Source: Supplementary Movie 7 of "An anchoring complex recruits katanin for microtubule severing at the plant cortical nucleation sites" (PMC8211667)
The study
The authors image fluorescently tagged proteins in living Arabidopsis cells, in wild type and mutants, to test what the proteins Msd1 and Wdr8, known from centrosomes in other organisms, do in plant cells, which lack centrosomes.

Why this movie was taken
It is the wild-type view of Wdr8, to be compared with the same view in an msd1a msd1b double mutant. Wdr8-GFP (grey, one channel) is driven by its own promoter; the cells are most likely cotyledon pavement cells. The cortex was filmed by confocal microscopy every 2 s for 302 s. The movie is not ordinary time-lapse: it is described as kymograph analysis along the cortex image from top to bottom. Judging by the frame size and count, each frame is the kymograph of one image line (horizontal, position; vertical, time, probably running downward), and successive frames step through the cell, not through time. A spot that stayed in place would draw a vertical line. No scale bar or clock.

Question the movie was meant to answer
How is Wdr8-GFP distributed at the cortex of wild-type cells, and how long does any localized signal stay in place?

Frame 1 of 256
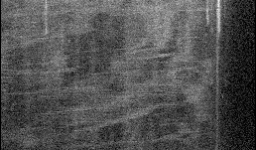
Arabidopsis pavement cells have no centrosome, so they organise microtubules at the cell cortex. Work in plants shows that γ-tubulin complexes, mostly docked on existing microtubules, nucleate new ones, and katanin often frees the daughters by severing them near their origin. In yeast and animal cells, Wdr8 and Msd1 act at spindle poles or centrosomes, where they help anchor microtubule minus ends. The experiment asks whether wild-type plant Wdr8 gathers at fixed cortical sites and for how long, for later comparison with cells lacking Msd1. Microtubules are unlabelled, so their involvement cannot be judged here.

Along this line, assuming time runs downward, most Wdr8-GFP is diffuse, but a few sites hold it in place. Two spots draw straight vertical traces that end abruptly after about 50 and 70 s, which suggests detachment or disassembly, though a focus shift could also end them. Both were present when filming began, so these are minimum lifetimes. A third site, near the boundary with the dark region, dims at about 60 s yet persists faintly to the end; it may have lost part of its Wdr8, or the faint remainder may be cytoplasm at the cell edge. Slanted streaks elsewhere show material drifting sideways, probably in streaming cytoplasm, while the spots stay put, consistent with tethering at the cortex.

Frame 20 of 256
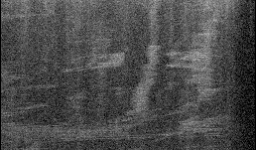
Wild-type Wdr8-GFP can gather at a cortical site, stay fixed there and then leave, and this stretch of cortex includes one such episode from beginning to end. Around line 11 a spot brightens over the first tens of seconds, holds one position for about 150 s and vanishes almost at once. Gradual build-up followed by sudden loss suggests recruitment and then release of the whole assembly, perhaps when a tethered microtubule end is freed, though no microtubules are visible to test this; bleaching alone would fade it slowly. The spot is absent from lines 7 and 14, so it is a compact particle. Two spots near line 4 last only about 30 and 45 s, so dwell time varies, although a line grazing a spot's edge could shorten its trace.

By line 20 no sharp spot remains. The broad, blurred band that shifts slowly sideways is probably a thicker pocket of cytoplasm moving, and the darker gaps may be organelles or vacuole excluding Wdr8.

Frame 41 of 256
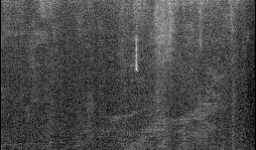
Wild-type Wdr8-GFP repeatedly occupies scattered cortical sites for about a minute and then leaves. The brightest sites here are a neighbouring pair at lines 25-26: both appear at about 52-58 s, build up, and vanish within a couple of seconds of each other near 122 s. The two could be linked, perhaps through one microtubule, but chance is possible. A field-wide focus change is unlikely, because spots at lines 28 and 41 carry on to about 140 s; each of those lasts roughly 70 s. Shorter visits of about 35-40 s occur at lines 34 and 37, and one near line 38 lasts roughly an hour-glass minute late in the recording, from about 215 to 276 s. A second spot at line 37 was already present at the start and lasts about 70 s; one at line 23 forms late and outlasts the recording.

Most of these sites gain Wdr8 over 10-40 s but lose it within about 4 s, while still bright, as at line 11. Gradual recruitment followed by sudden release of the whole assembly therefore looks like the usual course. The spots could be nucleation sites freed when katanin severs the daughter, but neither marker is visible here. The broad cytoplasmic band shifts and fades while the spots hold position, supporting cortical tethering.

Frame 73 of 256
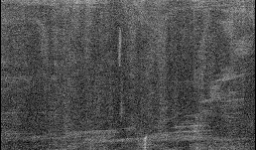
Wild-type cells keep placing Wdr8-GFP at scattered cortical sites for roughly a minute and then releasing it. At line 73 one spot appears at about 55 s, holds its position for nearly 80 s and vanishes. A fainter one forms almost at the same place about 70 s later and lasts some 30 s, so this patch of cortex may be reused, or a neighbouring site lies very close. Complete stays last about 75 s at line 49, 70 s at lines 51-52 and 55 s at line 62. Line 57 has a spot, present almost from the start, that lasts some 70 s; a very bright one at line 59 leaves by about 28 s.

At line 62 two spots end a minute apart while a thin trace near the edge persists almost throughout, which makes a general focus shift an unlikely cause of the losses. Each site probably releases its Wdr8 independently.

Late in line 73, shallow streaks mark a cytoplasmic strand moving across this line. A new spot forming at about 270 s stays fixed among them, strengthening the case for cortical tethering.

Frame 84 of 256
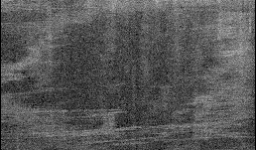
Wild-type Wdr8-GFP continues to dock briefly at isolated cortical sites, and the brightness of a site does not predict how long it lasts. At line 82 a very bright spot holds one position for about 55 s, from roughly 185 s, then disappears while still bright; a faint trace near the same place and time at line 80 is probably its edge. A spot at line 77 stays only about 25 s, and a weak trace at the same position and time at line 79 suggests the short visit is real rather than a grazed edge. Two faint spots form late at line 75, one persisting to the end of the recording.

Line 84 has no clear fixed spot. Diffuse Wdr8-GFP there shifts sideways in broad bands and, over the last 80 s or so, in fast shallow streaks, probably streaming cytoplasm. The darker central region may be where vacuole leaves only a thin cytoplasmic layer. Wdr8 is thus mostly a mobile pool, with few molecules tethered at any moment.

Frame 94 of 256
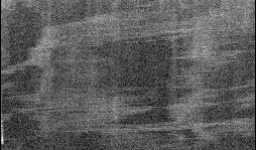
Wild-type Wdr8-GFP forms its brightest site of this stretch at line 89, where one spot appears at about 35 s, stays put for some 90 s and vanishes within a few seconds. Its signal rises almost continuously, more than doubling before the end, while its position barely changes; line 91 catches a faint edge of it only from about 70 s, and both traces end together. The site therefore kept recruiting Wdr8 until its release. Loss near peak brightness again argues against bleaching.

Other visits differ in length: about 10-15 s for a small spot late in line 89, and roughly 50 s, from about 240 s, for one at the field's edge in line 94. One at the opposite edge in lines 86 and 87 was present at the start and left by about 20 s.

Elsewhere in line 94, diffuse Wdr8 slides past in shallow streaks, probably streaming cytoplasm. The dark region beside it is probably where vacuole presses close to the cortex next to a thicker strand of cytoplasm.

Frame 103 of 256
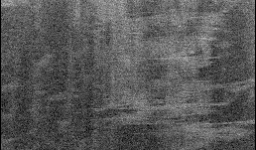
Wild-type Wdr8-GFP is almost entirely a mobile cytoplasmic pool along this stretch, with no convincing new docked spot by line 103. The bright spot at the edge of line 94 is faint at line 95 and gone by line 97, again fitting a compact particle. A faint narrow trace at lines 100 and 101 lies along a boundary between darker and lighter cytoplasm, so it is weak evidence for tethering.

The mobile pool here is mostly a long strand of cytoplasm running across the cell, nearly parallel to these lines. Its middle part leaves line 94 between about 80 and 175 s, which opens the dark region there, but still fills lines 100-103 over the same period. The dark region narrows line by line for that reason: the strand has sagged sideways, and the gap beside it is probably vacuole with only a thin cortical layer. Actin and myosin probably move such strands, though neither is labelled. A broad band that holds still is therefore not tethered Wdr8; compactness matters too.

Shallow streaks at about 115 and 245 s recur at similar times across these lines, suggesting streaming of material much larger than a spot.

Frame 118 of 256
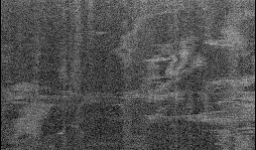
Wild-type Wdr8-GFP now docks at one exceptionally bright cortical site inside the otherwise diffuse pool. At line 115 a sharp spot appears at about 175 s, stays moderately bright for some 40 s, then brightens markedly and vanishes near its peak at about 270 s. It hardly moves toward or away from the line while it brightens, so the site recruited more Wdr8 before losing the whole assembly, as at line 89. Line 113 shows only a weak trace of it and line 118 none, confirming a compact particle.

Around it, curved bands at lines 111-118 probably record cytoplasm wrapped around a darker organelle or vacuole bulge that moves more slowly than the streaming streaks. At line 118 a faint band crosses much of the field at about 190 s. It is a cytoplasmic strand sliding sideways across successive lines, so it does not need a focus or sample shift. The docked spot appeared earlier and outlasted it, so the strand's passage does not explain the loss.

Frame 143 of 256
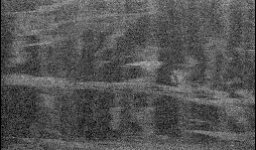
Wild-type Wdr8-GFP docks repeatedly in one small patch of cortex here, giving five compact spots within lines 124-135. At line 124 a very bright one lasts from about 70 to 120 s; at line 127 its neighbour lasts about 45 s. At line 129 one holds position from about 60 to 208 s, nearly 150 s and as long as the stay at line 11, while at line 128 another lasts from about 120 to 232 s. At lines 132-134 the fifth appears at about 150 s, becomes one of the brightest in the cell and vanishes near 215 s. Starts and endings are staggered even among these close neighbours, so each site releases its Wdr8 independently. The clustering may reflect a group of microtubules that recruits Wdr8, which cannot be tested here.

Elsewhere, a spot at line 122 is faint by about 50 s, brightens, and vanishes near 160 s; two others last about 30-45 s, and one forms at about 245 s and outlasts the recording. A blurred patch across lines 131-139 is too broad for a docked spot and is probably a pocket of cytoplasm.

By line 143 a continuous band takes about 40 s to cross the field, from about 155 s. A cytoplasmic strand is sliding sideways and reaches different parts of the line in turn, so the slope reports how the strand lies and moves, not streaming speed. The docked spots stay put meanwhile.

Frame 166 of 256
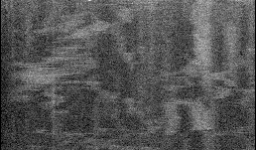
Wild-type Wdr8-GFP makes its longest complete cortical stay so far at line 158, where a compact spot appears at about 90 s and holds one position for some 170 s. Its trace runs straight through the period when the cytoplasmic strand crosses, which supports tethering. Around 258 s the spot slips sideways within a few seconds, lingers beside its old position for some 10-15 s, then disappears. A spot at line 38 holds still at that time, so this is not a sample shift. The Wdr8 assembly probably came loose, perhaps with a microtubule end, or was pushed by cytoplasm: a broad patch on the same line ends at almost the same time.

Two much brighter spots were present when filming began: at line 155 one leaves by about 30 s, and at line 160 another brightens until it vanishes at about 54 s. Other visits at line 158 last roughly 10 and 60 s and end earlier than its long stay, again consistent with independent release. By line 166 the strand's band is fragmented, and broad, long-lasting bands probably mark cytoplasmic pockets; one faint narrow trace there is weak evidence for docking.

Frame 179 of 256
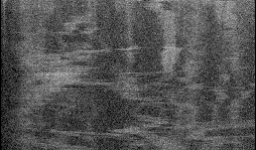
Wild-type Wdr8-GFP docks again at line 170, where a compact spot appears at about 25 s, holds one position for nearly 90 s and vanishes while still bright. Its absence from lines 168 and 173 fits a small particle. At line 173 a spot at the cell-edge side was present at the start and stays at least 80 s, another leaves by about 20 s, and a faint one appears near 275 s and outlasts the recording. By line 179 no convincing docked spot remains.

The mobile pool behaves differently: several broad, steady bands, which are rounded cytoplasmic pockets, break up together at about 145 s across lines 166-177. Renewed movement of the surrounding cytoplasm is the likely cause. A focus shift is unlikely, because line 158's docked spot carries on unchanged through that moment; line 170's spot had left some 30 s earlier.

Near 260-265 s thin, gently sloping streaks cross much of lines 173-179 as a cytoplasmic strand, lying nearly parallel to them, sweeps past. Its timing matches the late slip at line 158, so moving cytoplasm could have dislodged that spot.

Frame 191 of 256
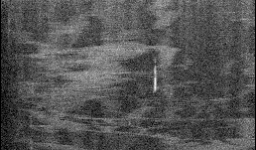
Wild-type Wdr8-GFP docks at two more compact cortical sites, and both lose it while bright. At line 181 a spot, faint when filming began, stays until about 50 s. It grows brightest there just before vanishing, but on line 182 it is already bright by about 20-35 s, so the particle creeps slightly from one line to the next and its late brightening is mostly that movement. At line 191 another appears at about 130 s, builds up, holds one position and disappears near 182 s. Neither appears on the lines sampled well before it, and the first is gone by line 183. The second sits where diffuse Wdr8 is sparse, so it is not simply a pocket of cytoplasm; local recruitment to a tethered site is more likely. A weaker trace near the field's edge at line 185 lasts at least 80 s.

The mobile pool changes abruptly near 95 s across lines 179-191, when a broad strand of cytoplasm sweeps into part of this cortex. Streaks return at about 240-270 s. Line 191's spot leaves between these events, so neither readily explains its loss.

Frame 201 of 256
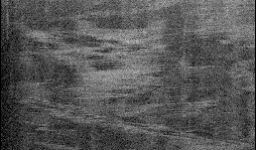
Wild-type Wdr8-GFP makes two more well-defined cortical stays, each a little over a minute, at sites that act independently. At line 194 a compact spot appears at about 90 s, holds one position and vanishes near 170 s while still bright; line 196 catches its faint edge over nearly the same period. At lines 198 and 199 another spot, far across the cell, is fixed from about 160 to 230 s and also ends abruptly. The second site gains Wdr8 just as the first loses it, so a field-wide focus change cannot easily explain both. The first onset needs more caution, because it coincides with the arrival of a cytoplasmic strand near 90-95 s, which may have brought an existing spot into view.

The second spot stays put while a streak of diffuse Wdr8 passes, again fitting tethering. By line 201 no convincing docked spot remains. A shallow band crosses most of the field from about 210 to 285 s. An oblique cytoplasmic strand is drifting sideways over this line, more gradually than the one at line 143; its slope does not give the speed of flow along the strand.

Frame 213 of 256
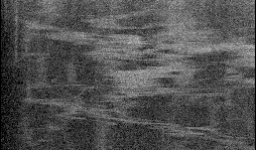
Wild-type Wdr8-GFP makes two compact cortical stays along these lines, both ending abruptly. At lines 203-205 a spot appears at about 215 s, holds its position while a streaming-like front crosses, then brightens and vanishes near 290 s. Staying put through moving cytoplasm again supports tethering. At lines 207-209 another lasts from about 20 to 70 s, brightest near its end, and is gone by line 211. A diffuse front reaches that spot as it disappears, so flow or a slight focus change might have ended it; the first spot shows that a passing front need not dislodge Wdr8. Near the cell edge, one spot leaves by about 45 s at line 205, while a fainter one at line 213 lasts until about 120 s.

In the mobile pool, a pocket on the side away from that edge thins progressively later, from about 70 s at line 201 to about 100 s at line 213. That gradual delay suggests cytoplasm moving obliquely across the lines, rather than a sudden field-wide focus jump.

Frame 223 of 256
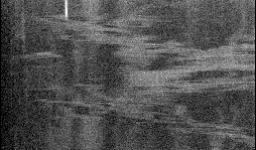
Wild-type Wdr8-GFP docks at two neighbouring but separate cortical sites, and both lose it abruptly. At lines 220-221 a compact spot appears at about 115-125 s, holds one position and vanishes near 175 s. At line 223 a much brighter one, slightly farther from the cell edge, is present when filming began and leaves at about 40 s while still bright; line 221 shows only a weak trace of it. The first spot is absent at lines 218 and 223, fitting a small particle.

A moving band of cytoplasm reaches line 223's spot just as it disappears, much as at lines 207-209, so flow could have ended it. A focus change is less likely, because the spot at lines 207-209 carries on through that moment. The first spot also appears soon after a brief streak crosses its position, so its onset may not be pure recruitment.

Farther from that edge, diffuse Wdr8 increasingly fills the cortex between about 95 and 185 s as broad strands of cytoplasm gather there. The thin dark lens left at line 223 is the gap between such strands, probably where vacuole lies close to the cortex.

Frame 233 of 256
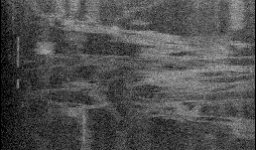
Wild-type Wdr8-GFP appears to use one cortical site twice. At line 233 a narrow trace near the cell edge runs from about 75 to 135 s, disappears for some 25 s, then returns at the same position for about 20 s. A tethering site that outlives its Wdr8 and recruits more would explain this, as line 73 hinted, although one particle briefly leaving the line or focal plane would look the same. At line 228 a compact spot appears at about 240 s and outlasts the recording; it is fainter at line 230 and gone by line 231.

A second late trace at line 233, from about 215 s to the end, is also a docked spot. It is compact in both directions and stays put, although it sits at the tip of a pocket of cytoplasm that on earlier lines looks like a broad band.

In the mobile pool, early pockets break up progressively across the cell between about 40 and 60 s as the front passes. That order favours moving cytoplasm over a field-wide focus jump. Incoming cytoplasm has also nearly filled line 223's dark lens.

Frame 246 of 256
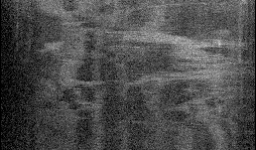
Wild-type Wdr8-GFP docks at more compact cortical sites, and one of them creeps slowly. On the side away from the earlier cell edge, a spot shows briefly at line 246 from about 80 to 95 s, at line 244 from about 80 to 165 s, and at line 242 mainly from about 105 to 160 s, brightest near its end. It has moved by about two lines before it is lost. Spots elsewhere, such as the one at line 129, hold still over this time, so the whole sample did not shift. Its peak also brightens after it has settled, so the late gain is probably recruitment and not only movement into the line.

At line 235 another spot lasts from about 55 to 90 s, beginning just after the cytoplasmic front passes, which may have uncovered it, and it too is brightest just before loss. Near the earlier edge, a thin trace at line 242 stays fixed for about 160 s, ending near 250 s. Line 233's late spot is still narrow at line 235 and gone by line 237.

By line 246 broad, steady late bands suggest calmer cytoplasm, and both margins are dark, probably because the cell narrows here.

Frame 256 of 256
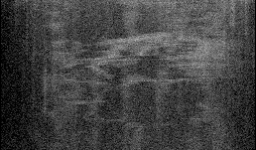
Wild-type Wdr8-GFP ends this scan with a short stay and an unusually long one. At lines 249-251 a very bright, compact spot is present from the start and leaves abruptly at about 33 s, still bright. At line 253, in the dark margin, a narrow trace persists for the whole 302 s, fainter at line 254. It may be Wdr8 on an exceptionally stable site, but a stationary autofluorescent particle in or near the wall is possible. Its steadiness argues against large sample or focus movements, so release better explains most abrupt losses. At line 256 another margin spot lasts from about 130 to 225 s.

In the mobile pool, the leading front near 65-85 s reverses slope between lines 246 and 256, probably because cytoplasm streams in different directions or its front curves.

Overall, scattered cortical sites hold Wdr8 for roughly 10-170 s, many for about a minute. The movie cannot show whether Msd1 or microtubules set that time.

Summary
Plant cells lack centrosomes and arrange microtubules at the cortex. In this wild-type cell, most Wdr8-GFP is a mobile pool. Read together, the lines show it as a network of cytoplasmic strands and pockets with darker gaps between, probably vacuole close to the cortex; the strands bend and slide sideways, drawing the sloping bands. A small part of the Wdr8 gathers in compact spots that mostly hold position while strands pass, as expected if they are tethered at the cortex.

The overall dimming down each frame, as expected from bleaching, supports reading time downward. Spots come and go throughout the 302 s. At line 11 one builds up, stays about 150 s and vanishes. Line 89's stays from about 35 to 125 s, line 129's from 60 to 208 s, and line 158's for some 170 s, slipping just before loss. Sites typically gain Wdr8 over 10-20 s and lose it within about 4 s. Endings are mostly staggered, even in the cluster at lines 124-135, and other spots hold still meanwhile, so independent release is more likely than bleaching, sample movement or a focus shift. One neighbouring pair, at lines 25-26, starts and ends almost together.

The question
The movie answers this for one cell. Wild-type Wdr8-GFP is mainly diffuse, with sparse, scattered cortical spots. Complete stays last roughly 10-170 s; among 35 clear ones the median is about 56 s, and half lie between about 40 and 75 s. Brighter sites do not stay longer. Durations are less certain where spots were present at the start or outlasted filming (lines 1, 228, 253), or where a strand crossed them (lines 207-209, 223). Line 253's trace lasts all 302 s but could be autofluorescence. This movie alone cannot show whether Msd1 sets dwell time or whether spots sit on microtubules. In the companion msd1a msd1b recording, the same search finds far fewer high-contrast spots, consistent with Msd1 helping Wdr8 to gather; it is one cell against one, and diffuse signal there is different.

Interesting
Nearly all complete sites are brighter late than early and then lose Wdr8 at once (for example lines 25, 89, 133). Release of a microtubule minus end is a likely cause: in a companion two-colour movie, Wdr8-GFP sits at one branch point for about 75-80 s and is gone when the daughter microtubule detaches. A review of other work reports that Msd1-Wdr8 tethers daughter minus ends at nucleation sites and recruits katanin, which cuts them free (PMC10095862). Whether each spot here marks such a site is still a guess. Imaging Wdr8 with microtubules in wild type and katanin mutants would test it: spots should persist without severing.

Some positions may be reused (lines 73, 233), suggesting that a docking site outlives its Wdr8. Confidence is low, because a particle could briefly leave focus or a neighbour could lie close by. Two-dimensional tracking with a microtubule marker, compared with chance recurrence, would help.

Some of the most persistent traces lie near cell margins (lines 1, 242, 253), perhaps because edges hold Wdr8 more stably. Confidence is low: brief edge visits also occur (lines 86-87), and wall autofluorescence is possible. Untagged controls, spectral imaging and lifetimes mapped against a membrane marker would test this.

